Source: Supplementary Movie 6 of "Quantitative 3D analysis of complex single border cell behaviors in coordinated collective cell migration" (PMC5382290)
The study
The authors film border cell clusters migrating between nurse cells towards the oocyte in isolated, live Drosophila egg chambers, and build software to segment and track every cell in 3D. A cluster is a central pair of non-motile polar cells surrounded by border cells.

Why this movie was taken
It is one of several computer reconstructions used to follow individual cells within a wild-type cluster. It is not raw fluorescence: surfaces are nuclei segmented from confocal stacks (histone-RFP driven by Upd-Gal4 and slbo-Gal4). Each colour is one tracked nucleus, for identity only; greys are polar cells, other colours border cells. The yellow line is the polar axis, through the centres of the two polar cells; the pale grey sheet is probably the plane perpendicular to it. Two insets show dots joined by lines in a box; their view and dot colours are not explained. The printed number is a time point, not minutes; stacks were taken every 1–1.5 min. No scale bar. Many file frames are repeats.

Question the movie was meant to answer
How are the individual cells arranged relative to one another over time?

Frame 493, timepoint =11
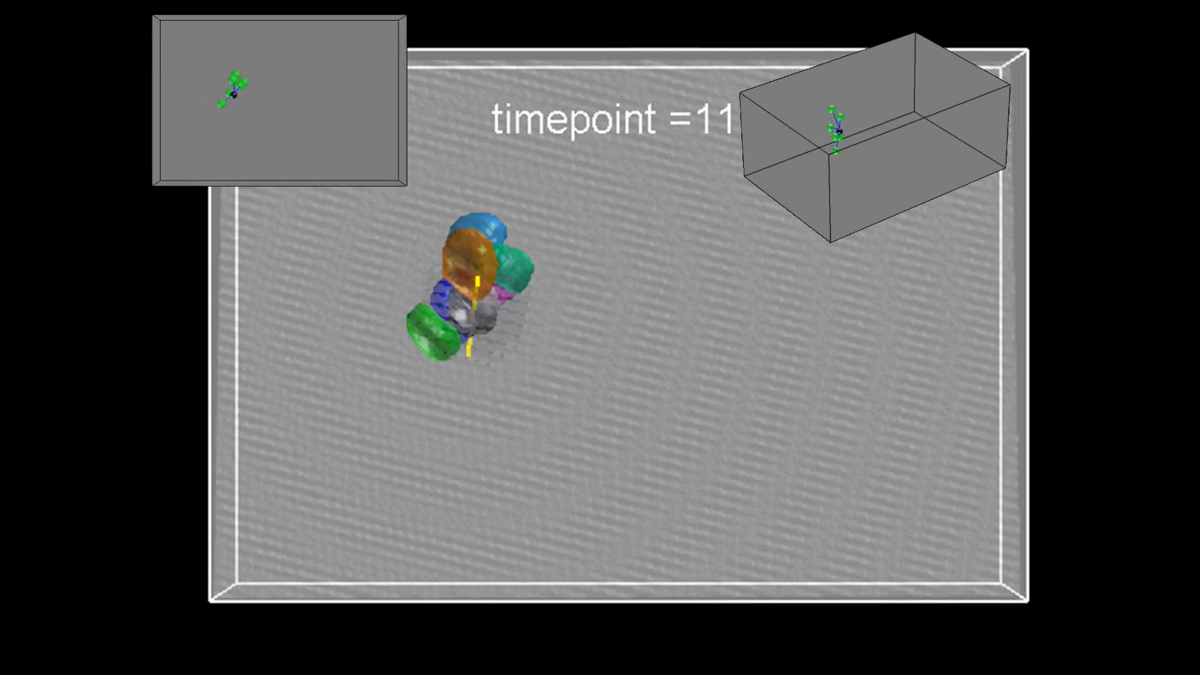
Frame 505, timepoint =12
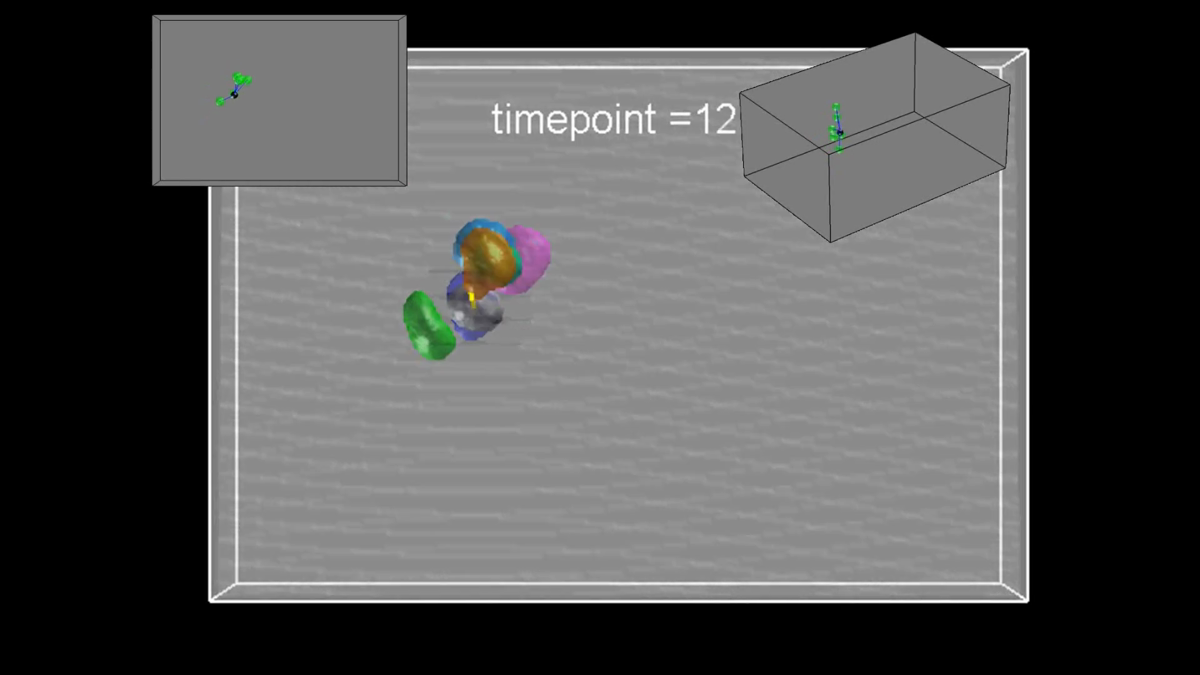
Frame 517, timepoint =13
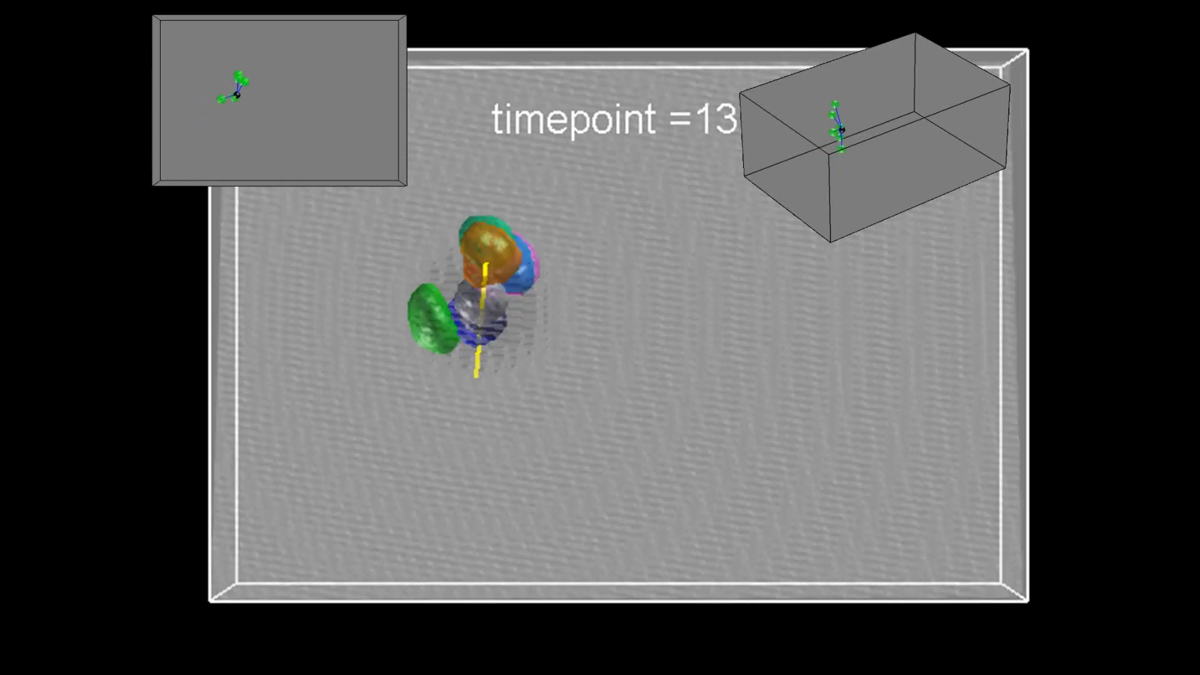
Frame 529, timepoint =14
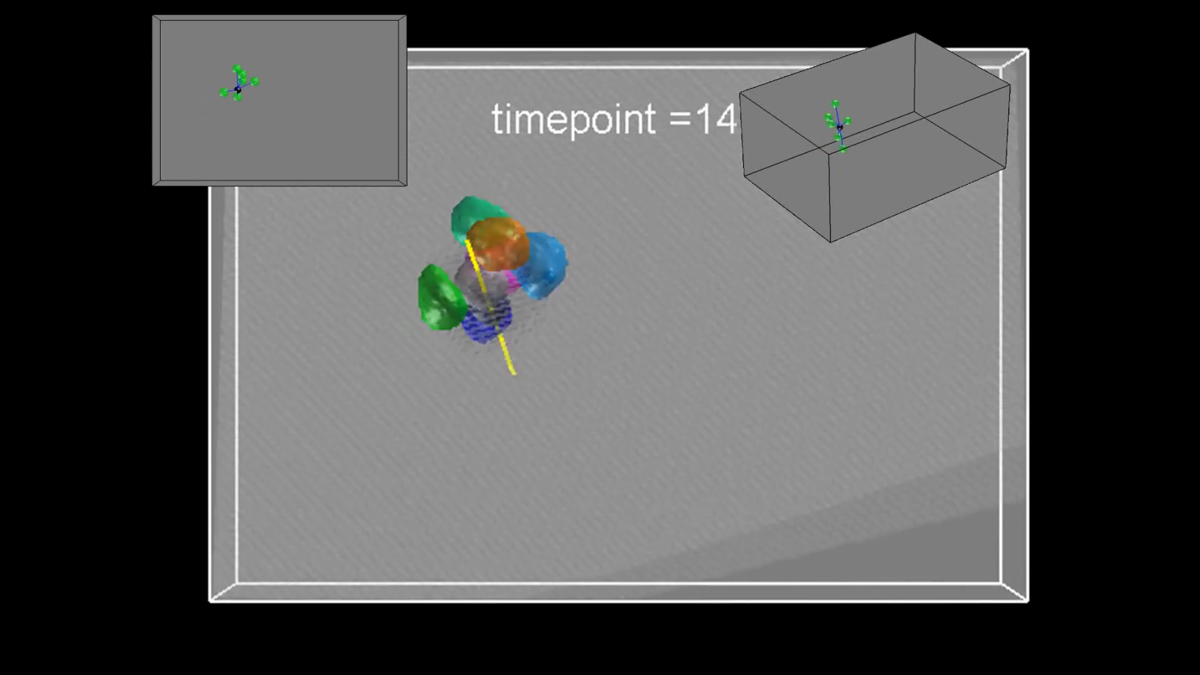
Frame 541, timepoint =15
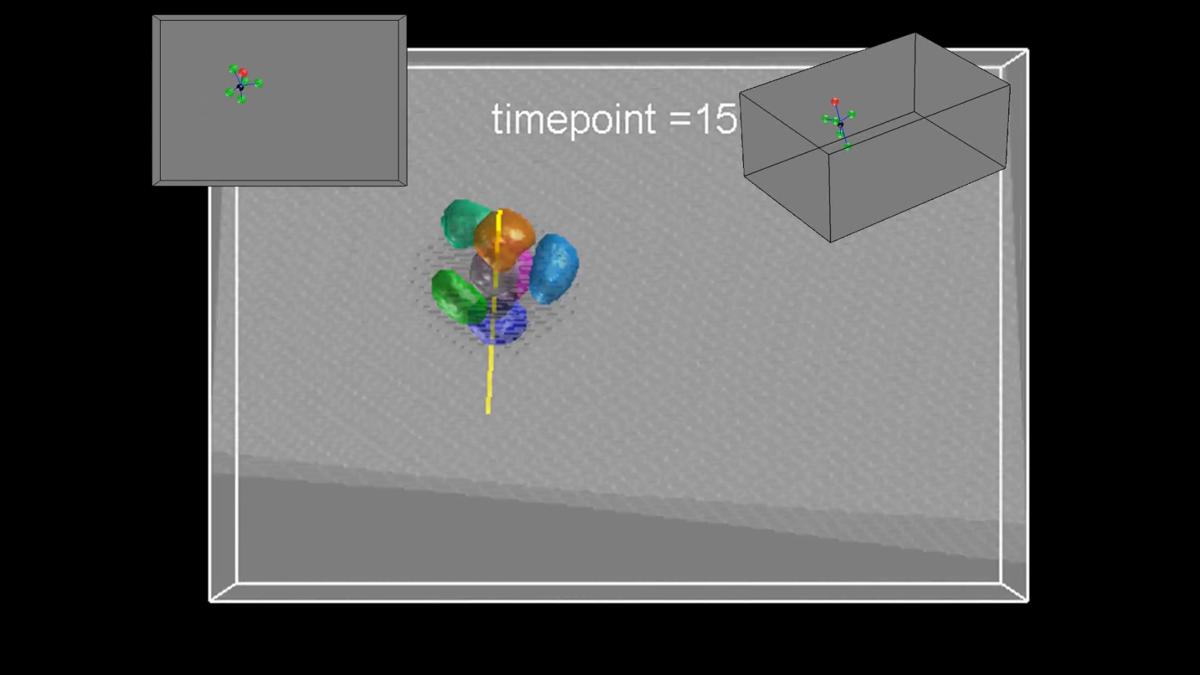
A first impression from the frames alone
The reversal at time points 12-13 looks like a one-step swap of places, so it needs an identity check. Seen: at 12 the former outlier shows on one side behind the near-side cell and its neighbour as a sliver on the other; at 13 they have traded sides in a single 1-1.5 min step while largely hidden. Inference: this is either very fast sliding (or a local roll) or a tracking label switch between two close nuclei. A switch would mean the first insertion was never undone, and would change which cell takes part in the second event and which one returns to the exposed flank.

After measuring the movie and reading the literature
Apparent cell swap is overlap, not mislabelling
Two cell nuclei seem to trade places in one step of this movie, but depth recovered from the inset views shows them passing one above the other with identities most likely intact, as one cell moves back through the gap it had crossed minutes earlier.

Border cells surround two polar cells and can slide past one another, which the authors call neighbour exchange. Here the light blue cell starts as an outlier, slips between teal and magenta, and is back on the right flank by time point 15. The first reader saw blue and teal apparently trade places at 12-13 and asked whether the tracker had swapped their labels. Volume, intensity and raw segmentation cannot be tested: only renderings are available.

The appearance is real, but it is a projection. The two insets show the same nuclear centres from two directions, so depth can be recovered. Cameras fitted to the box corners err by at most 0.2 pixel, and the recovered centres fall on the coloured nuclei. Teal lies 15-17 units nearer the viewer than blue at both times, nearly one nuclear diameter (18). Keeping the labels costs 17.1; swapping costs 33.4. Teal covers blue in both pictures. For this one step a blue/teal switch is unlikely. Blue/magenta is less clearly excluded (25.3 against 15.8), and blue's hidden position at 13 is the least certain fit.

Roll is not enough: the other cells turn 7 degrees, leaving blue off by 11.7 units. Blue's signed distance from the plane through the polar centre, teal and magenta goes from -20 at time point 1 to +19 at 10 and back to -20 at 15, crossing at 4-6 and again at 12-13, each time inside the gap between the two. Against a simple reading, orange changes side of that plane twice as well, though outside the gap, and teal moves more than blue at 10-11. So what is seen is relative: one cell, one cluster, an exchange that is undone. Why is untested.

The paper describes only the outward leg. Supplementary Movie 10, apparently the same cell with membranes, marks a neighbour exchange at time point 13. So the event is partly reported; its reversing the first is not. Recomputing the topology metric gives highs near t=19, lags 6 and 13, as in Fig. 4d, but from blue-teal rather than the gold cell named in the text; this is approximate.

The test is not blind. It agrees with the labels in 14 of 14 steps to time point 15, and in 8 of 9 afterwards; at 22-23 teal jumps 23 units and teal/orange is ambiguous. That bears on the gold-cell event and is where a raw-data check is most needed. Projected reversals also occur in both movies described as without exchange, so they are not evidence by themselves.

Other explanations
1. Blue/teal label switch: about 0.04. For: both partly hidden; matching is frame-to-frame on overlap and distance. Against: both nuclei would have to jump most of a nuclear diameter in opposite depth directions at once; swap cost is twice keep cost.
2. Roll as the sole cause: about 0.05. For: the cluster does rotate. Against: the rigid fit of orange, indigo, magenta, light green plus the six-cell centroid turns 7 degrees at 12-13 and leaves blue off by 11.7, others 3.3-6.1; plane side cannot change under rigid rotation. Caveat: the centroid includes blue and teal.
3. Segmentation exchanging mass between close nuclei: about 0.04. Against: centres stay 18 units apart and blue keeps going the same way for two more steps (11.4, 9.1). Not excluded without raw stacks.
4. Blue/magenta switch: about 0.03. It is the second-best assignment at 12-13 (total 47.2 against 37.7; pair 25.3 against 15.8) and magenta is nearly hidden at tp13. Less clearly excluded than blue/teal.
5. Teal is the chief mover and blue is passed: not a rival to identity, but to the wording 'blue returned'. Partly true before tp12.

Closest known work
Nearest, opened: PMC5382290 (the source). Same: this movie, this class of event, tp13 marked as exchange in Movie 10. New here: the depth-based identity check, and that the exchange at 12-13 reverses the first one.
- PMC13128136 (opened, passages only): phase-field model citing earlier imaging for positional rearrangements; it omits intra-cluster rearrangement; no reversal.
- PMC7580893 OrganoidTracker, PMC8942949 and PMC8211246 (T1 exchange theory): search abstracts only; general context.
Six searches found no border cell reported returning through the same gap. Classic live-imaging papers (Prasad and Montell; Bianco) were not retrieved or read, so absence from print is weakly supported.

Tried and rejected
- Main-view colours alone for identity: rejected, hidden nuclei.
- Black-dot threshold detection failed in most views; replaced by a disc fit.
- An unconstrained fit misplaced blue at tp5; fixed by fitting the red dot separately.
- First fits at tp23-24 missed teal; refitted, not rechecked by eye.
- The identity test does flag a case: at tp22-23 teal jumps 23.2 units and distance-only assignment prefers exchanging teal and orange. From rounded coordinates the costs are nearly tied (about 29 keep, 28 swap): a lead on the gold-cell event, not a finding.
- Plane side as a blue-specific marker: rejected, orange crosses the plane too; angles used as well.
- Movies 7/8 colour-median reversals: biased by occlusion, say nothing about depth, and show that projected reversals happen without reported exchange.

